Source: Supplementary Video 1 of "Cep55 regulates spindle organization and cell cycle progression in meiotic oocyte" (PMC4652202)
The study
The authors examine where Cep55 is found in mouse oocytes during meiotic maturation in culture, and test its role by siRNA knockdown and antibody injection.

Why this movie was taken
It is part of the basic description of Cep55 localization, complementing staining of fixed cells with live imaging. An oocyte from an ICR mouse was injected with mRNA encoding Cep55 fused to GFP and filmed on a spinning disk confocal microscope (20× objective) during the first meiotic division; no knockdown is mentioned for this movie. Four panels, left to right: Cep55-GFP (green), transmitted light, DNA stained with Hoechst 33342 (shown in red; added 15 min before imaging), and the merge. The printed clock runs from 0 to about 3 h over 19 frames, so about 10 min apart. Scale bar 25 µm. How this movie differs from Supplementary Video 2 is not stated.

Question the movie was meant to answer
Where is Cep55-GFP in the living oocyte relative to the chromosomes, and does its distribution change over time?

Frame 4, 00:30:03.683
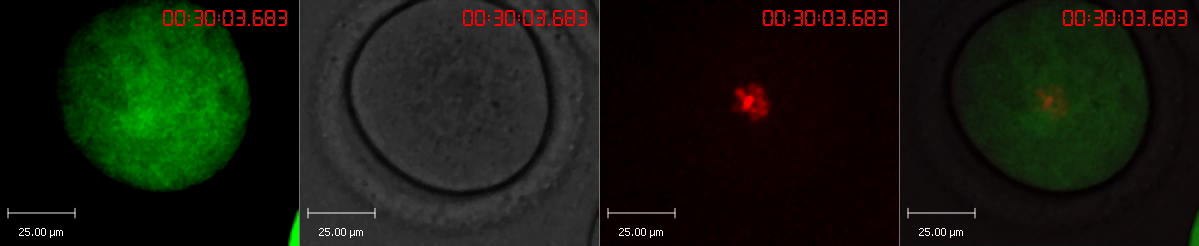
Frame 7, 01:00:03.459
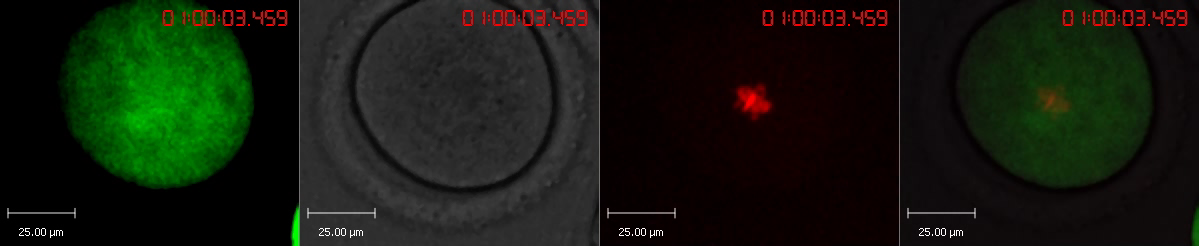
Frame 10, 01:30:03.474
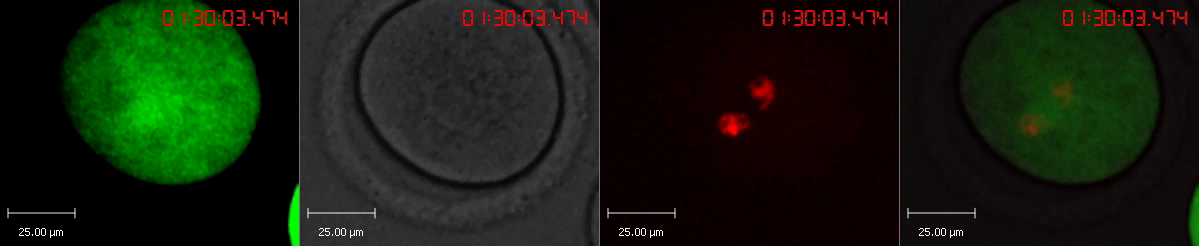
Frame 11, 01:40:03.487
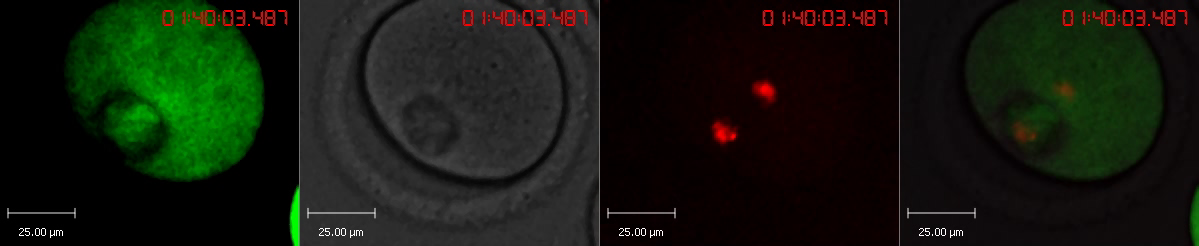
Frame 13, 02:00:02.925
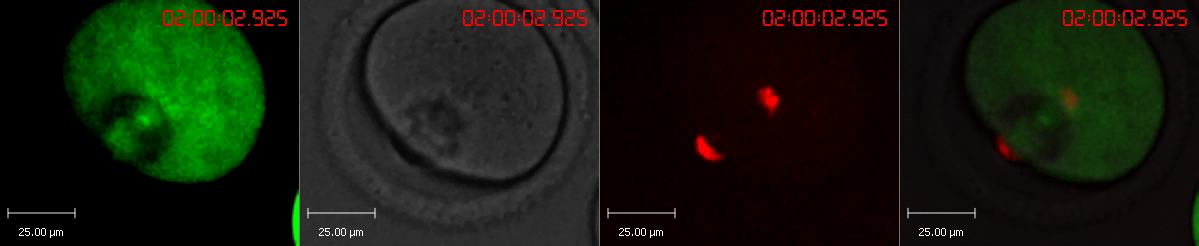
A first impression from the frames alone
Cep55-GFP cloud seems to move from the future outer-pole side to the midzone as anaphase starts. At 70 min the enriched zone is centred several micrometres from the bivalents, on the side the leading set will move to. At 80 and 90 min it is centred close to the midpoint between the separating sets. By eye it moves inward by several micrometres while the leading set moves outward past it, with little drift of the oocyte. A purely spindle-shaped organelle-free pocket carried outward with the chromosomes would not obviously do this. In somatic cells Cep55 is centrosomal and is kept from the midzone until late division by mitotic kinases including Plk1, so a pole-to-midzone switch is plausible. Poles are unlabelled, and a tilting spindle or a reshaped organelle-free zone could look similar.

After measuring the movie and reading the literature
Separating chromosomes overtake a hazy Cep55 cloud
In this one egg a hazy Cep55-rich zone goes from lying beside the chromosomes to lying between the separating sets, mostly because the outer set travels out past it; a second egg did not show a zone that stays still, and whether Cep55 itself changes place on the spindle is untested.

Limits come first. The movie has no spindle, pole or free-GFP marker and no 3D information, so why the haze changes place cannot be tested. The second oocyte also disagrees with part of the simplest account.

At first meiotic anaphase a mouse oocyte sends one chromosome set toward the future polar body. The first reader saw a Cep55-GFP cloud move inward from the outer side of the chromosomes to the middle of the separating sets.

Relative to the chromosomes this is real in the main movie: the zone lies about 6.7 µm outward of the DNA at 70 min, about 1.6 at 80 and under 2 at 90. Relative to the cell there is no lasting inward travel. Across 27 measurement settings the zone at 90 min differs from 70 min by a median of -0.5 µm (range -2.9 to +0.8), while the outer set moves 12.9 µm out and the midpoint of the sets 4.5 µm out. The 80 min frame is broader on the inner side, with peak and outer edge kept; an artificial 5 µm inward shift looks different. Frames 1-2 are nearly as broad, so that shape is not unique.

Video 2 (one oocyte) has a similar one-sided zone and broadens at first separation. But its zone is not stationary: the peak goes from 5 to 2 to 7 to 12 µm. Whether the offset from the set midpoint falls depends on the measure. The stationary-zone claim thus holds in 1 of 2 oocytes.

I favour, at about 0.55, an outer set travelling through and past a hazy spindle half. Outward spindle migration after anaphase onset is known, with the midzone moving 8-9 µm. A tilted spindle would explain why only one side is seen, given the round DNA patch and two-sided staining in fixed cells, but DNA sum and sharpness show no focus step at 80 min. True redistribution along the spindle remains possible, about 0.3, because a zone standing still while the spindle moves outward has changed place on the spindle. Whether the haze is bound Cep55 or protein filling organelle-poor space is also open: an inert GFP tetramer concentrates in the worm meiotic spindle volume. Plk1 control is known from somatic cells and untested here.

The authors already state the sequence of poles, midzone and midbody and show stills in Fig. 1C. A later paper puts CEP55 at the oocyte midbody ring. What is added is a caution: in this oocyte most of the apparent switch is chromosome movement. Labelled tubulin, free GFP and 3D imaging at 1-2 min would settle it.

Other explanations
(1) Cep55 really redistributes along the spindle from pole side to midzone, about 0.3. For: offset from DNA falls in the main oocyte and, by centroid, in Video 2; Video 2's peak moves inward 5 to 2 µm at first separation; the authors state poles then midzone; a compact inter-set focus appears in f12-15. Against: main-movie peak and outer edge do not move inward at f9, while an injected shift does; Video 2 half-max COM keeps about 2 µm offset. (2) Tilt, focus or shape artefact dominates the relative change, about 0.15. For: one plane or unstated projection, 10 min sampling, round DNA patch. Against: steady DNA sum and sharpness, low drift. (3) Nature of the haze (a separate question): organelle exclusion without specific binding, about 0.5. For: diffuse, about 1.6x flank, fills the polar-body pocket in Video 2, inert tetrameric GFP concentrates in the C. elegans spindle volume. Against: later compact midbody focus. The first reader's argument that such a pocket could not do this is not upheld, since the zone does not have to move inward. (4) Plk1-gated switch: a cause for (1), untested here.

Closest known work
Nearest: PMC4652202 (opened), the source: same poles-midzone-midbody sequence, no measurement. PMC6168559 (opened passages): spindle and midzone move 8-9 µm outward after anaphase onset in mouse oocytes; same geometry, no Cep55. PMC7341875 (opened passages): about 8-fold rise in spindle speed shortly after anaphase onset; no Cep55 in the passages read. PMC10654508 (opened passages): CEP55 at the mouse oocyte midbody ring in early telophase I, MKLP1-GFP at the midzone from anaphase onset; no Cep55 track through anaphase onset in the passages read. PMC5171826 (opened passages): Kif2a at poles in MI and midbody in telophase I; same kind, different protein. PMC5943338 (opened passages): cites that Plk1 phosphorylation keeps CEP55 off the anaphase spindle; somatic cells. PMC11222656 (opened passages): GFP tetramer concentrated in the C. elegans spindle volume. PMC7142149 (opened, oocyte terms searched): Cep55 dispensable for most mouse divisions; nothing on oocyte localization found. Left as new: only a caution about reading this movie.

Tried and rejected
My first reading, a stationary zone repeating in both oocytes, is withdrawn: Video 2's zone moves. A uniquely broad frame 9 is weakened by f1-f2. A focus change at f9 was tested by DNA sum and transmitted-light sharpness and not found, but these are coarse; a lower thresholded DNA total at f9 (117k, 88k, 121k) had pointed the other way and is explained by dimmer dispersed DNA. Drift and saturation rejected. Simple inward translation at f9 rejected using an injected shift. The over 2x flank ratios in frames 11-13 are inflated by dark flanks and are not used as evidence.

